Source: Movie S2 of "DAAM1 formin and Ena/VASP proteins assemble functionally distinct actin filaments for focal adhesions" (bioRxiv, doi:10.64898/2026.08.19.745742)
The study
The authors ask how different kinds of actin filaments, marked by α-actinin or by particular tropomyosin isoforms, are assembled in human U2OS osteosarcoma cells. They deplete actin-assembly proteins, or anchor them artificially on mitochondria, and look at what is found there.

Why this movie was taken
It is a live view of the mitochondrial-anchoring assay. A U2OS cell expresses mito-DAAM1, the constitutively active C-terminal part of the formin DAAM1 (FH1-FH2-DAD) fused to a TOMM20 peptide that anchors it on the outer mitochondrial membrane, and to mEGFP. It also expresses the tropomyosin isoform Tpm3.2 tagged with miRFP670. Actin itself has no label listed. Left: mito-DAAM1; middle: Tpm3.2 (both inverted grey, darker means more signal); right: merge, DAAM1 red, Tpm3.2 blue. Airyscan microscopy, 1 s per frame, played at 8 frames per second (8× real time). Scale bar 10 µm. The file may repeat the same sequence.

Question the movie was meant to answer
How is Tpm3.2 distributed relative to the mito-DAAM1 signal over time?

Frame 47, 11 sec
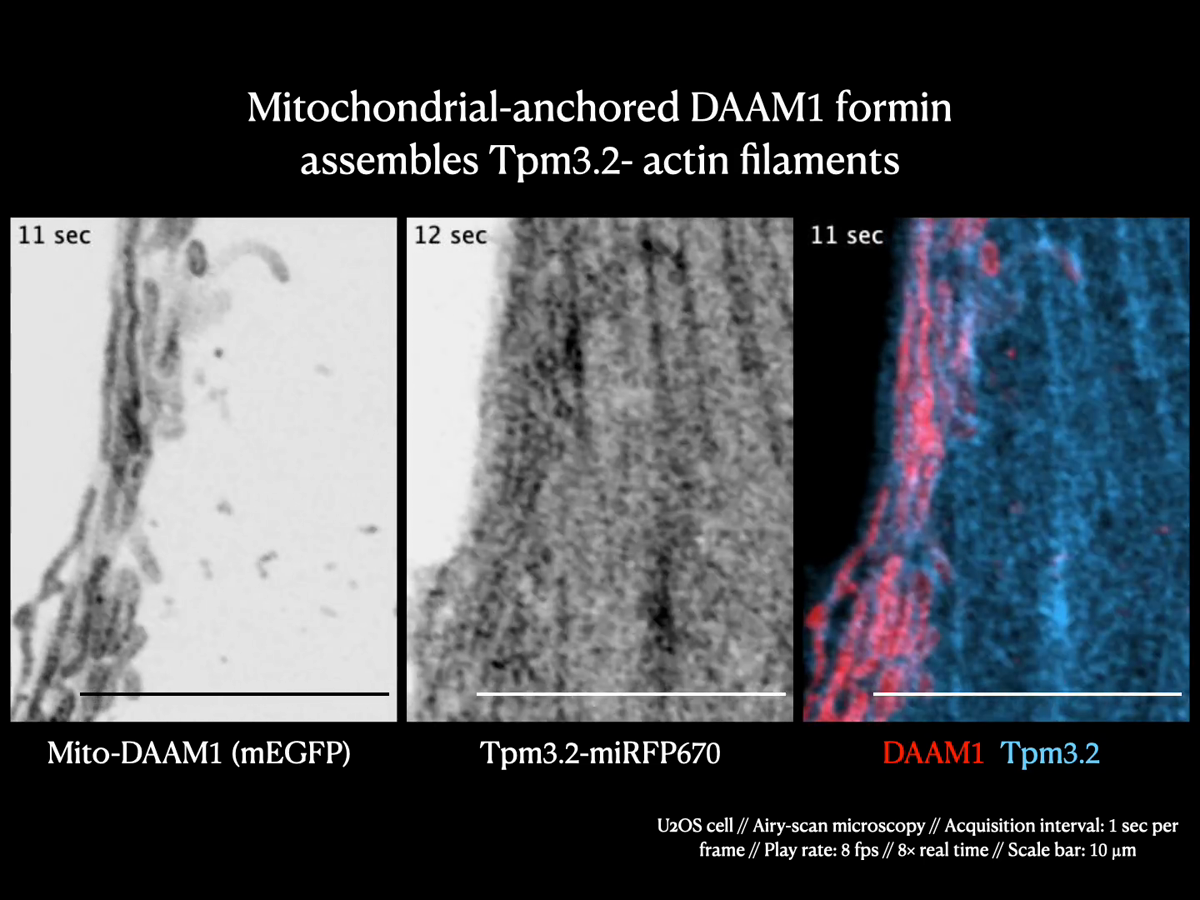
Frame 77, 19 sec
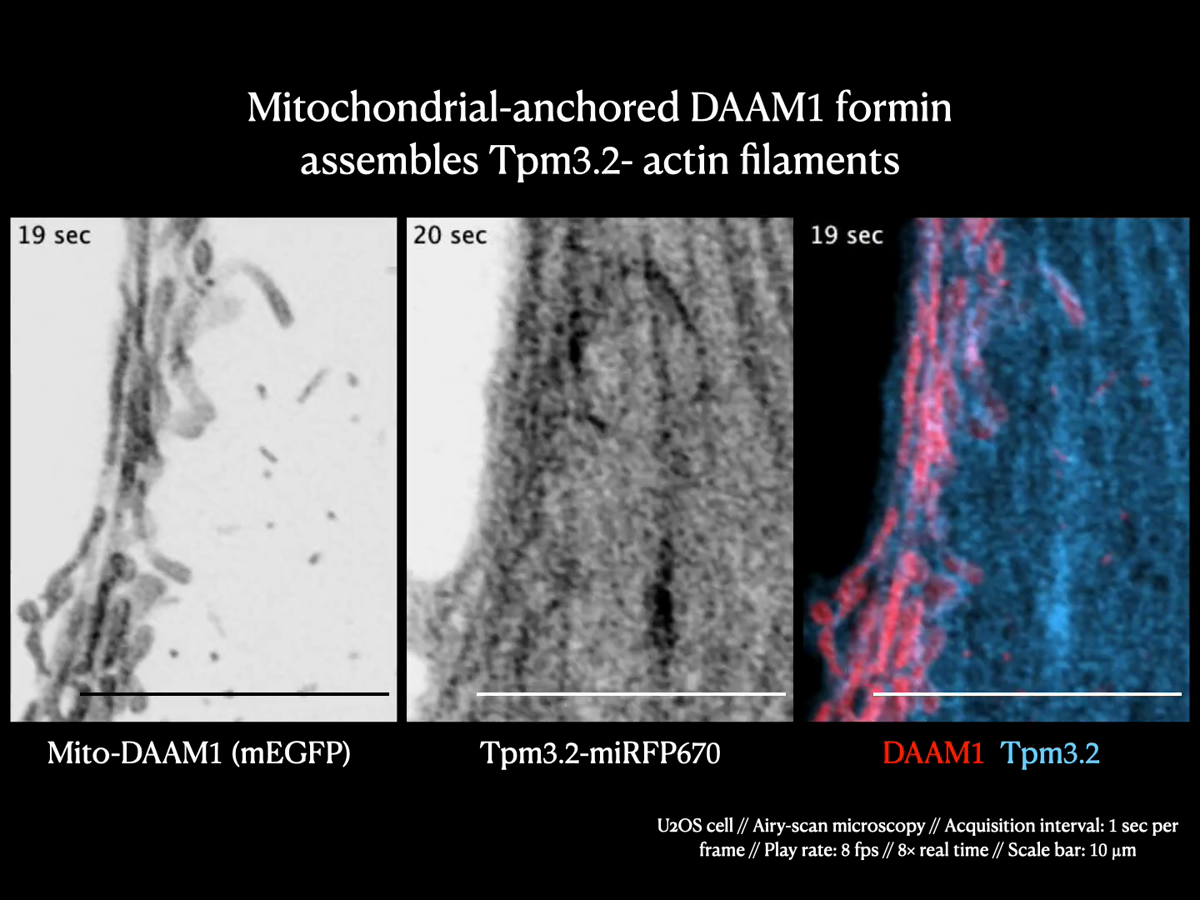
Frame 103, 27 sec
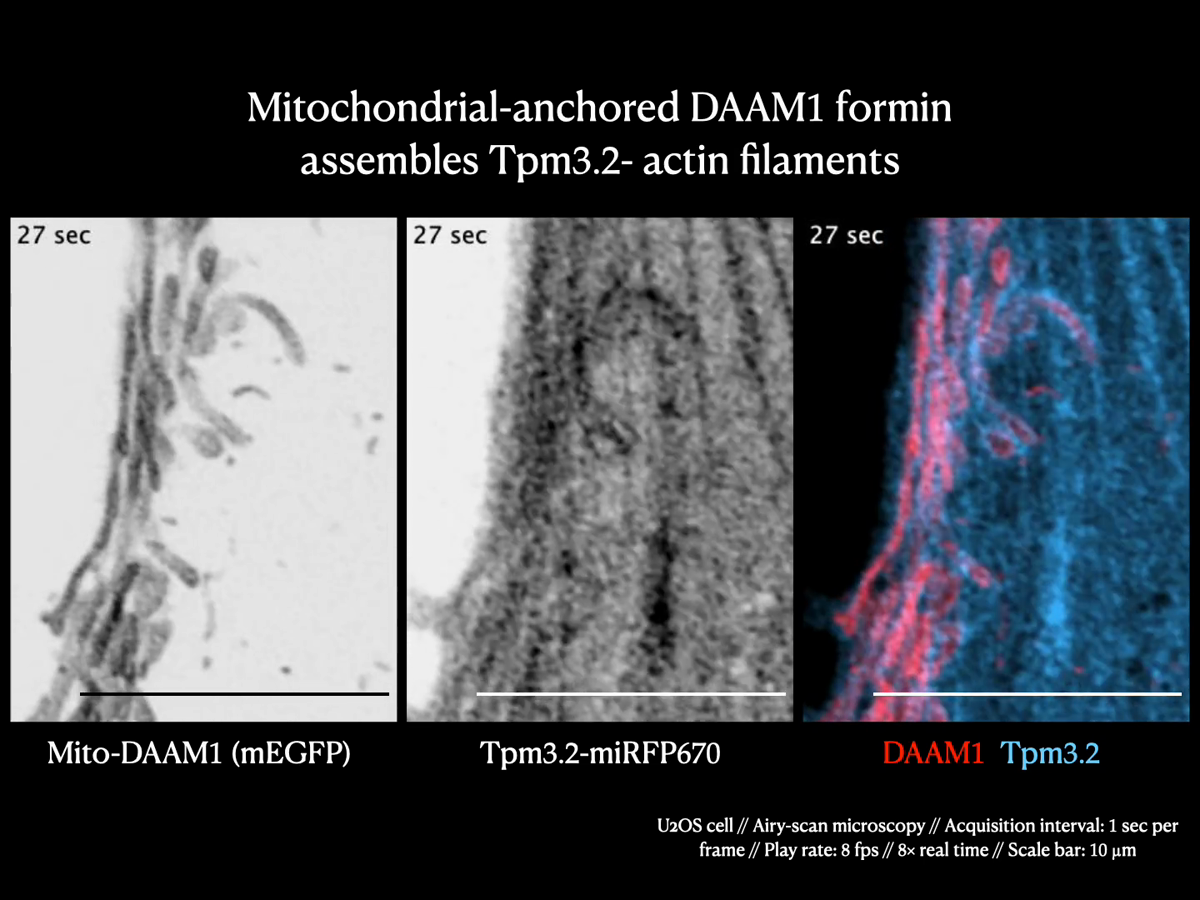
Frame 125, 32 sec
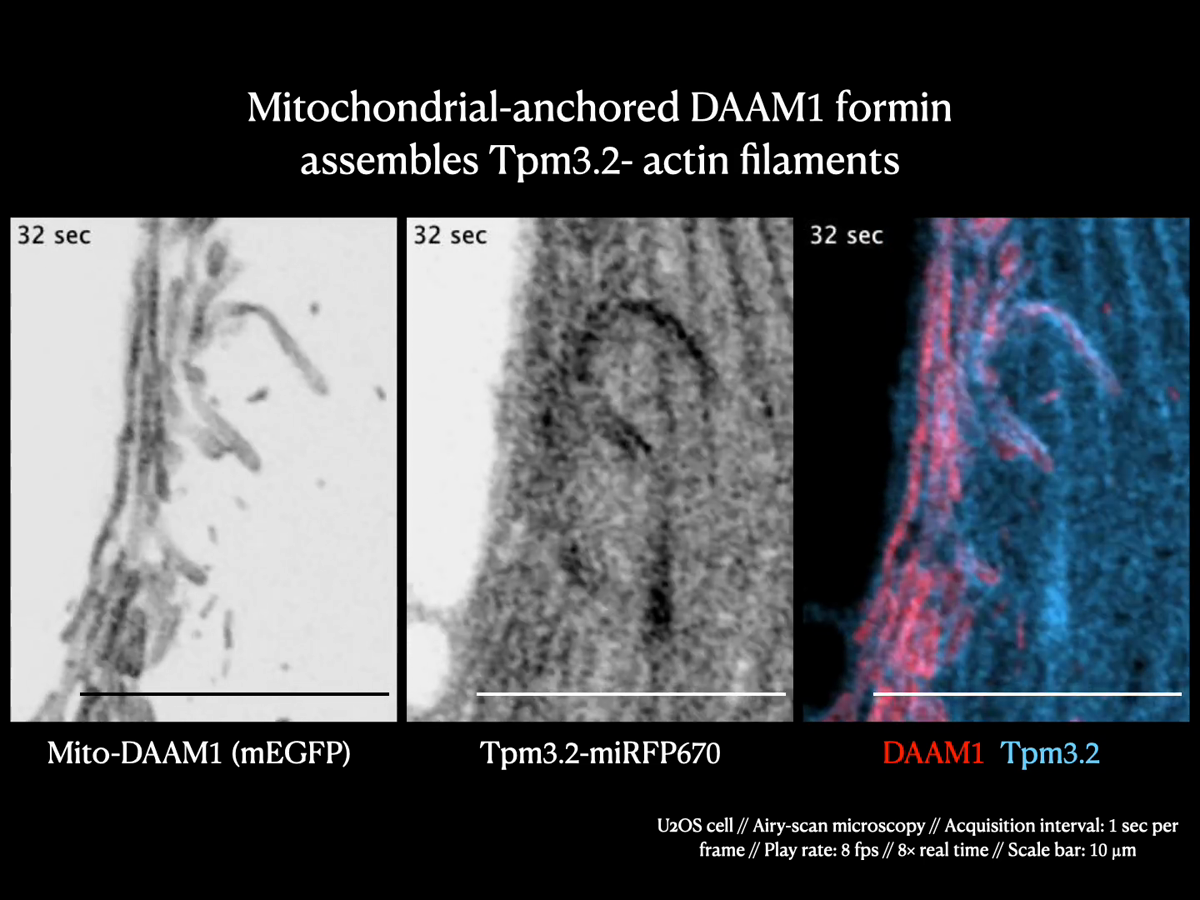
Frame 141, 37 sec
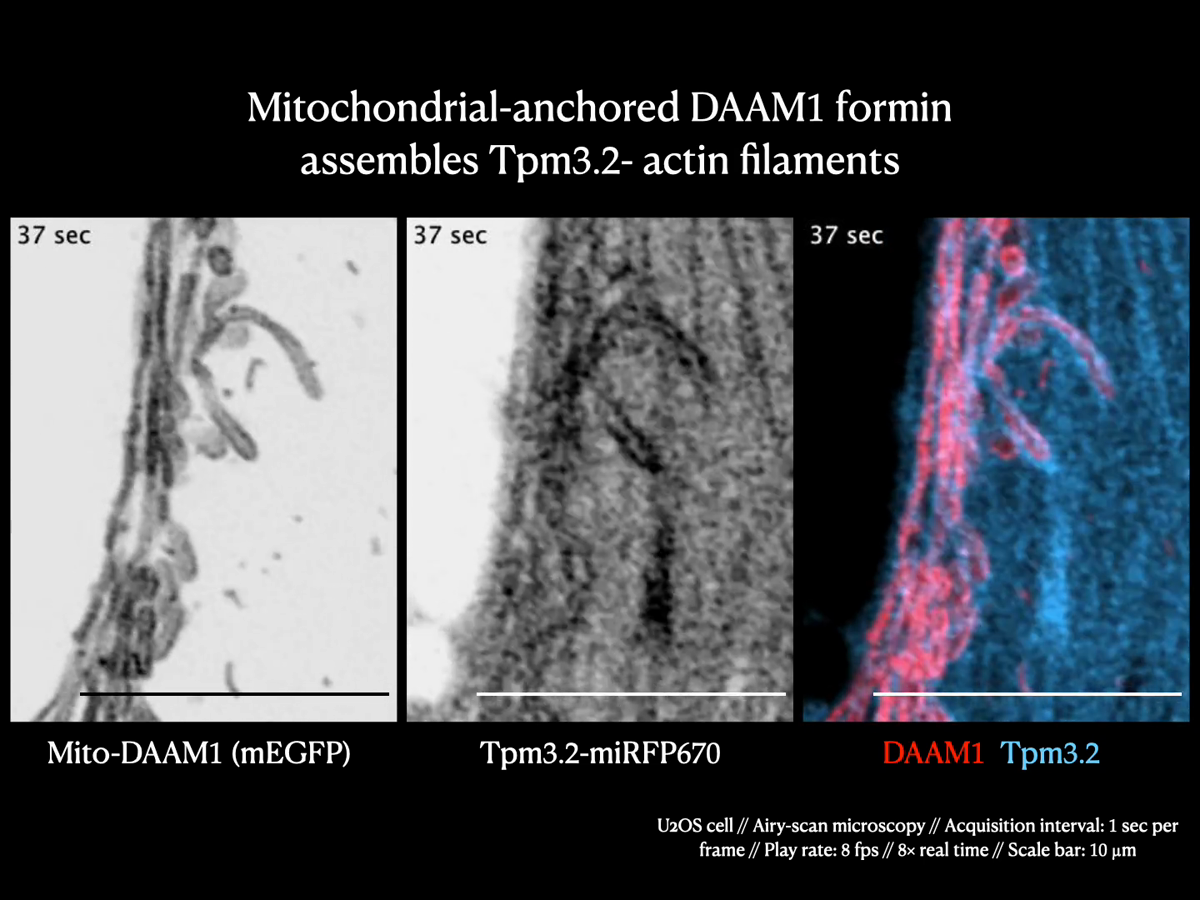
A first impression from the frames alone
Tpm3.2 coating does not scale with anchored DAAM1: thin, DAAM1-pale tubules are coated most strongly and the DAAM1-rich lower pack only patchily. Seen: as the arched mitochondrion thins and its DAAM1 signal becomes pale (about 47-65 s), its Tpm3.2 line is among the strongest in the view. The lower group is DAAM1-rich but gains only patchy lines, clearest at 57-62 s. Established: formin output depends on profilin-actin supply, and tropomyosin binds cooperatively along filaments. Inference: where active formins are dense they may compete for actin and make many short filaments that hold tropomyosin poorly, while sparse formins on exposed tubules make fewer, longer filaments. Access to actin, tension, bundling or focus could also explain it. The relation was judged by eye, not measured.

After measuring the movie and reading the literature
Tropomyosin coating rises less than anchored formin
In one cell, two thin exposed mitochondria carry more tropomyosin than two crowded groups richer in the anchored formin; in a second recording, the crowded group carries more tropomyosin in total but still less per unit of formin, and why is untested.

A formin fixed to the mitochondrial surface should build actin that tropomyosin coats. The first reader saw pale, slender mitochondria strongly coated and a formin-rich lower pack only patchily, and proposed that crowded formins compete for actin and make filaments too short to hold tropomyosin.

First the limits: there is no actin label, Movie S2 is one plane of one cell, and the outright reversal was not seen in Movie S3 (0 of 1). The cause is untested.

In Movie S2 the pattern is in the pixels. Two tubules exceed two packs in excess Tpm3.2 in 27 of 27 sampled frames (50 and 55 against 31 and 7 grey levels), with less DAAM1 (61 and 82 against 98 and 90). The frames view the same four structures, so this is one case, not 27. The result depends on the measure: fine line contrast per DAAM1 is the same on tubules and upper pack (0.60, 0.56, 0.60), and only the lower pack is low (0.27). The arch's paling is a fall in peak brightness; integrated DAAM1 per length does not fall.

In Movie S3, the paper's z-stack, the main pack has more DAAM1 and more excess Tpm3.2 than exposed tubules (47 against 31), so coating rises with formin. It rises less than in proportion: 0.30 against 0.37 per DAAM1, and lower at all four planes measured.

I first held that focus and crowding made the contrast. Two tests went against this. Only 1 of 4 S3 tubules shows DAAM1 dimming more than Tpm3.2 off focus; one shows the opposite and two neither. A model with proportional coating and extra blur makes packs look better coated than tubules, not worse.

Density alone does not explain it either. The upper pack has more DAAM1 than the lower in 24 of 27 frames and more Tpm3.2 in all 27. Adding synthetic coating to the lower pack shows the measurement would have found it. I infer, at about 45%, that geometry and surroundings matter most: packed mitochondria displace tropomyosin-bearing cytoplasm and packs sit at different heights. True saturation remains possible, about 25%.

The paper shows strong recruitment, but measures the brightest tubule, and I found no comparison with local formin level. The nearest paper opened, PMC6482184, finds that tropomyosin concentration rather than two other formins sets incorporation. What is left as new is a local map in two fields, not a mechanism.

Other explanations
1. Real sublinear dosage (supply of actin or Tpm3.2 limits coating where DAAM1 is dense), about 25%, including the first reader's short-filament mechanism at about 5%. For: lower excess per DAAM1 in packs in both fields; pixel correlation positive but modest. Against: upper pack has more DAAM1 than lower and more Tpm3.2 (27 of 27 frames); S3 total excess rises with DAAM1 (31 to 47). Filament length and actin are not visible.
2. Maturation of the coat on newly extended tubules, about 10%. For: arch Tpm3.2 per length rises 1305 to about 1930. Against: the arch also moves into the plane; no tracking in S3.
3. Focus and optical crowding, about 15%. For: 1 of 4 S3 tubules. Against: 3 of 4 tubules, and the forward model.
4. Display, bleaching or looping artefact, about 5%. Against: stable cytoplasm, little saturation. Unknown display scaling could still bend ratios.

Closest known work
Nearest paper opened: PMC6482184 (passages): Tpm3.1/3.2 concentration, not mDia1/mDia3, sets tropomyosin incorporation. Same: tropomyosin need not track formin. Differs: depletion of other formins, whole-cell level. Left as new: a local map of Tpm3.2 against membrane-anchored DAAM1, in two fields only.
PMC13092864 (passages): Tpm3.1 on mitochondria-associated actin in HeLa cells. Differs: endogenous actin, no formin dose.
PMC5404920 (passages): yeast tropomyosin loads cooperatively and is displaced from dense networks by fimbrin and cofilin. Differs: in vitro, no anchored formin.
PMC5158027, PMC5070803 and PMC3095617: abstracts only. No paper with this relation in 6 searches.

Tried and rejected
Focus and crowding as the main cause (my first submission): reversed by 3 of 4 S3 tubules and by the forward model. Lower-pack null as insensitivity: rejected by injection. Defocus of lower-pack DAAM1: not supported by sharpness. Bleaching and saturation: not supported. Global channel shift in S2: best offsets differ by region, so none applied. The first S3 skeleton was coarse (15-40 px per tubule) and its per-region numbers are replaced by ridge-based ones (20-29 px per tubule, 1714 px in all); on the new skeleton max-projection rho in the main pack is 0.35, not the 0.60 given earlier. Checks used wrong crops and give no numbers used here. Movie S1 was viewed, not quantified.

